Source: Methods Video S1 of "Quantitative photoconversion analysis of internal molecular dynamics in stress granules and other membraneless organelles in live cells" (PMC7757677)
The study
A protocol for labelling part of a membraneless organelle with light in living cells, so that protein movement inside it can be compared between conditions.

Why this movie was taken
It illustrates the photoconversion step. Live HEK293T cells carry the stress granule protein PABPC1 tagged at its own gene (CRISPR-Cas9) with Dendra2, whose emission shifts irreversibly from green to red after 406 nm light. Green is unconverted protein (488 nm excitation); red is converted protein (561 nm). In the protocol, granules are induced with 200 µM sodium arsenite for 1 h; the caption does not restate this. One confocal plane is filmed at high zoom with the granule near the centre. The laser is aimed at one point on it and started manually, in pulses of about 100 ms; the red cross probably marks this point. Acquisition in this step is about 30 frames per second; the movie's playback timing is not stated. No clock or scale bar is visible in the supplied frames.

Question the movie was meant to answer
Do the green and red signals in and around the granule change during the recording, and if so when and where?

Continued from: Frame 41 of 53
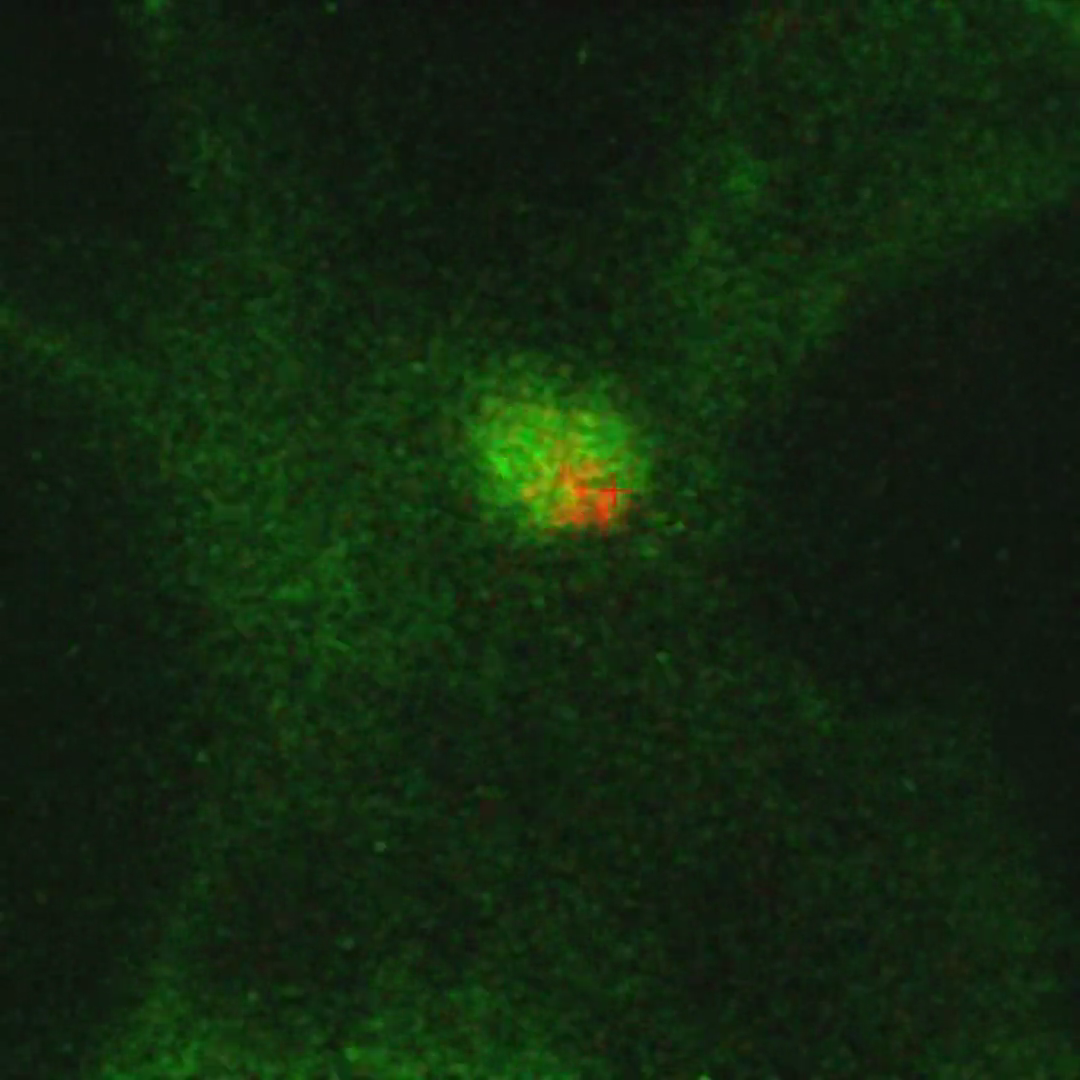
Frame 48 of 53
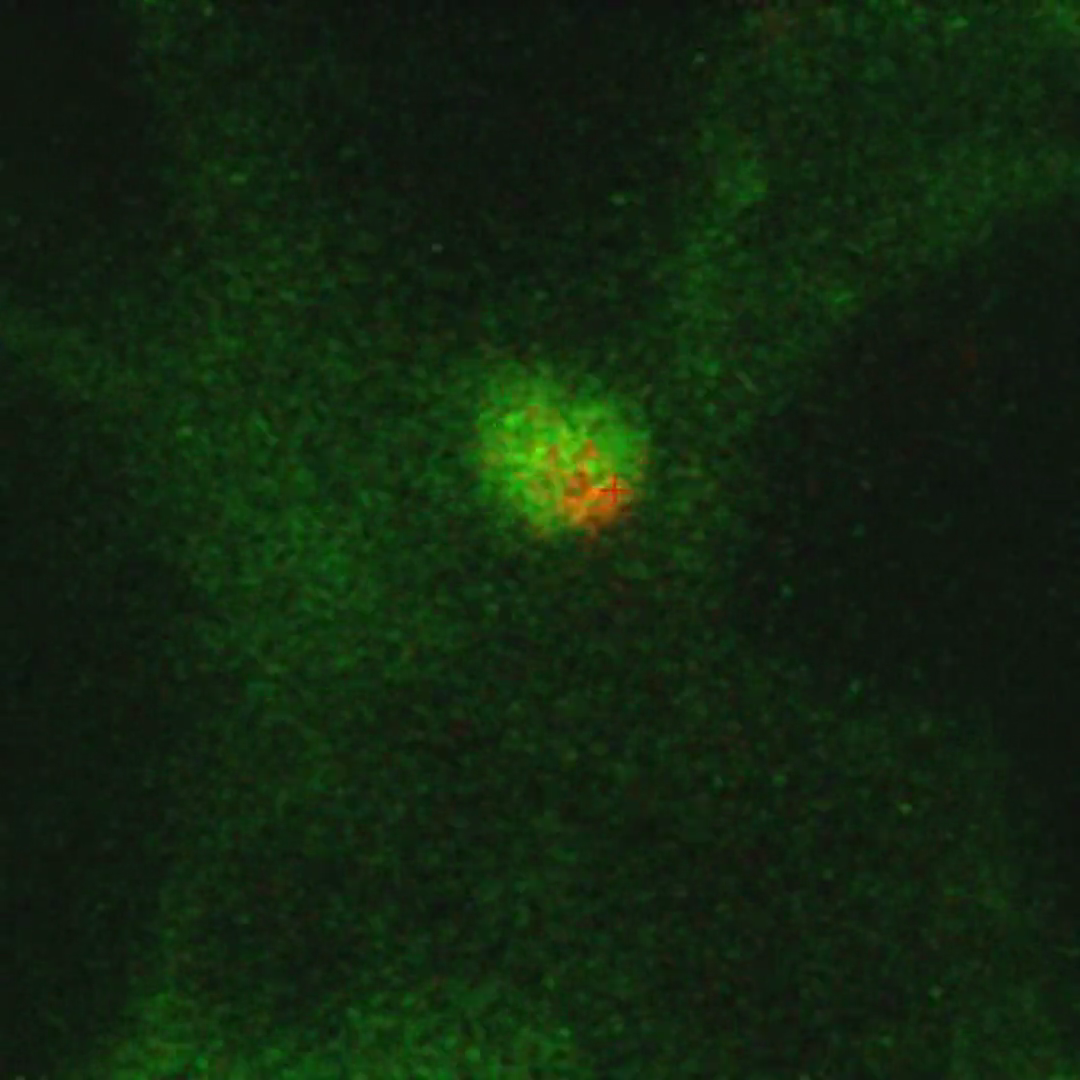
Converted PABPC1 has settled back to about its level before frame 38: it stays concentrated at the targeted margin and grades into unconverted protein through the granule's middle. The patch weakens around frame 43 and is stronger again by frame 45, a swing no larger than earlier flicker. The gain at frames 38 to 41 did not hold, so it gives little support to continuing pulses.

Unconverted PABPC1 in the granule shows almost no further decline, within the patch or outside it, which weakens the case for ongoing drainage. Within the patch it stays at roughly three-fifths of its starting level. If unmarked molecules are exchanging in from the rest of the granule, their gain is too small to separate from noise. The far side remains mostly unconverted, so the granule has not homogenised. Either slow exchange with RNA and protein partners preserves the gradient, or weak continuing conversion replenishes it.

The faint converted halo in the neighbouring cytoplasm persists at about the same level, and unconverted PABPC1 in the cytoplasm is still creeping down.

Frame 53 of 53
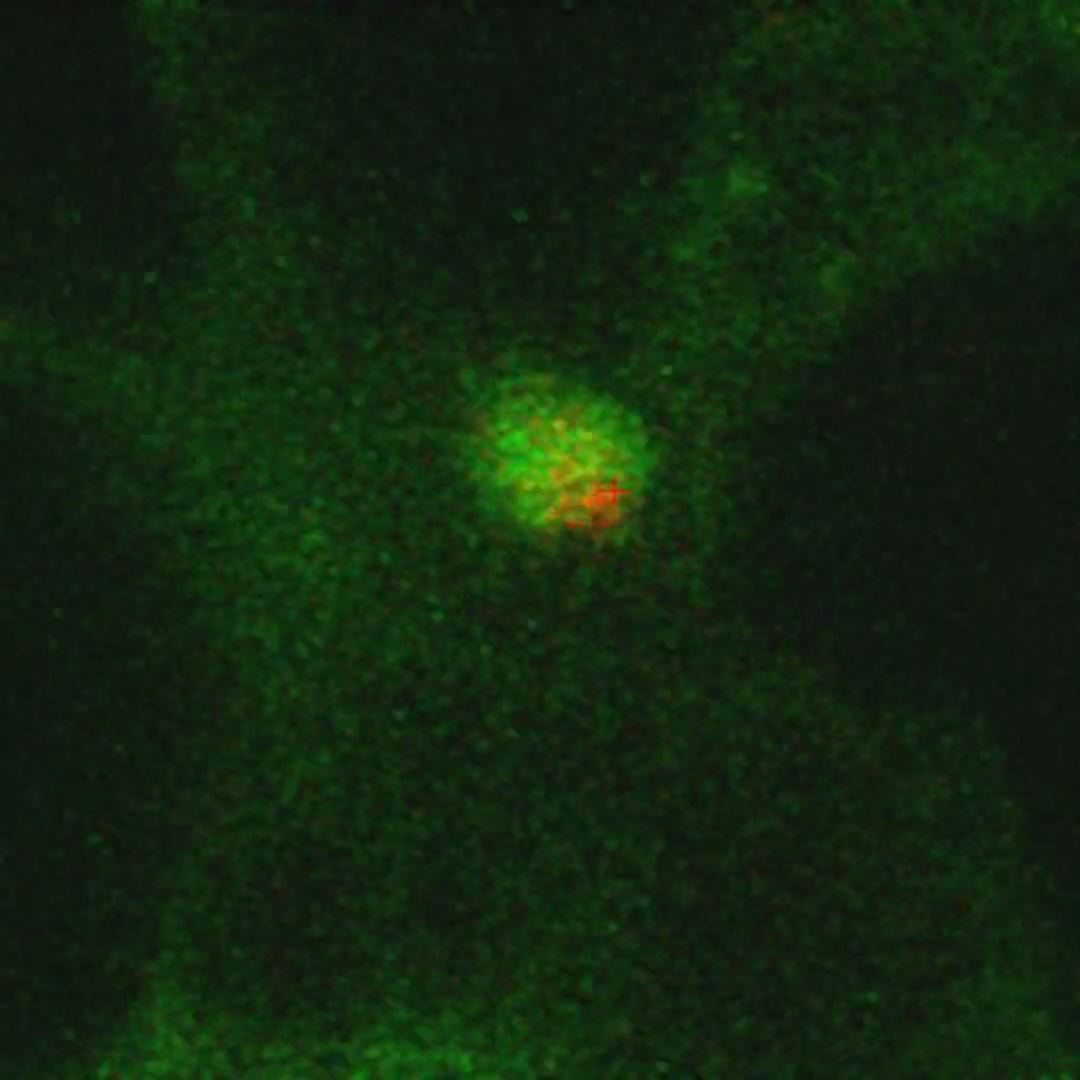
Converted PABPC1 is no longer gaining and is probably beginning to decline slowly. It remains concentrated at the targeted margin, mixed with unconverted protein through the granule's middle and sparse on the far side, but averaged over the last frames the granule's converted signal is about a tenth below its peak at frames 38 to 41. Single-frame swings, such as the stronger patch at frame 51, are larger than this drift. The loss is not matched by a gain on the far side, so it looks less like inward mixing than like bleaching or exit no longer fully replaced by new conversion; slight focus drift remains possible.

Over the whole movie, converted signal rose at the targeted margin from frame 13 to about 29 while unconverted signal fell there, then levelled off without evening out across the granule. Marked molecules probably mix inward, slowed by binding to RNA and protein partners, but stray or continuing conversion could shape the same gradient. Without pulse times or a time scale, it gives no mobility rate.

A faint converted halo stays in the cytoplasm beside the patch to the end. It does not grow as the granule's signal falls, so exit is not shown directly; no wider converted pool builds up, which fits dilution.

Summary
Stress granules hold PABPC1 through its binding to poly(A) RNA and through the wider RNA–protein network. They have no membrane, so molecules can move within them and exchange with the cytoplasm. Here Dendra2 marks part of the granule's PABPC1 permanently. At frames 1–12 unconverted PABPC1 filled the granule far above the cytoplasmic pool, with no converted patch. A faint tint of converted protein appeared at the targeted margin at frame 13, was clear by about frame 17 and strengthened to about frame 29, while unconverted signal fell there to roughly three-fifths of its start. The patch then fluctuated around a plateau, highest at frames 38–41, and the granule's converted signal ended about a tenth below that peak. Weaker converted signal mixed into the granule's middle, but the far side stayed mostly unconverted. Inward movement, slowed by binding, probably contributes to this gradient, though light from the beam's edges or continuing pulses could too. A faint converted halo also appeared in the cytoplasm beside the patch. Times are frame numbers because playback timing and pulse times are not given.

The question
Yes, both signals change, in the granule and around it. Converted PABPC1 rises beside the target from frame 13 to about 29 (compare frames 1, 13 and 29), then holds with flicker and a slight late decline (frames 41 and 53). Unconverted PABPC1 falls most within that patch and by about a quarter to a third elsewhere in the granule. Outside, a weak converted halo, a few percent of the patch, is clear from about frames 21–27 and stays to the end, only on the targeted side and within roughly half a granule width. Unconverted signal in the cytoplasm is flat for about nine frames and then falls, by over a quarter near the granule and about a fifth farther away. The movie answers when and where clearly for the targeted margin. It does not show whether the halo is PABPC1 that left the granule, cytoplasmic protein converted in place, or partly blur, and the cause of inward spread remains unresolved.

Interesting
1. The converted gradient persists from frame 27 to 53. It could mean PABPC1 mixes slowly because of RNA binding, or that continuing conversion renews it. I am confident of the gradient, not of its cause. One logged pulse, followed by tracking both forms, with an RNA-binding mutant and a fixed-cell control for beam spread, would separate these.

2. Unconverted signal dims far beyond the patch, including in the cytoplasm, and starts at about the time of conversion, not at frame 1. Steady imaging bleaching alone does not fit that timing, and most of the cytoplasmic loss has no matching converted gain. Exchange through the converting spot, bleaching or dimming by stray 406 nm light, or focus drift could contribute. My confidence in the timing is good, in any one cause low. Imaging without 406 nm light, and aiming the laser at cell-free space nearby, would test it.

3. The granule's outline looks slightly rounder at frame 53 than at frame 1. This could be relaxation, fading of the far corner, or drift through the focal plane. In other work, arsenite granules keep an irregular, nonspherical base shape and behave as viscoelastic droplets [PMC10191439], which argues against quick rounding. Confidence in real reshaping is low. Fast three-dimensional imaging with a second granule marker such as G3BP1, with and without conversion, would tell.

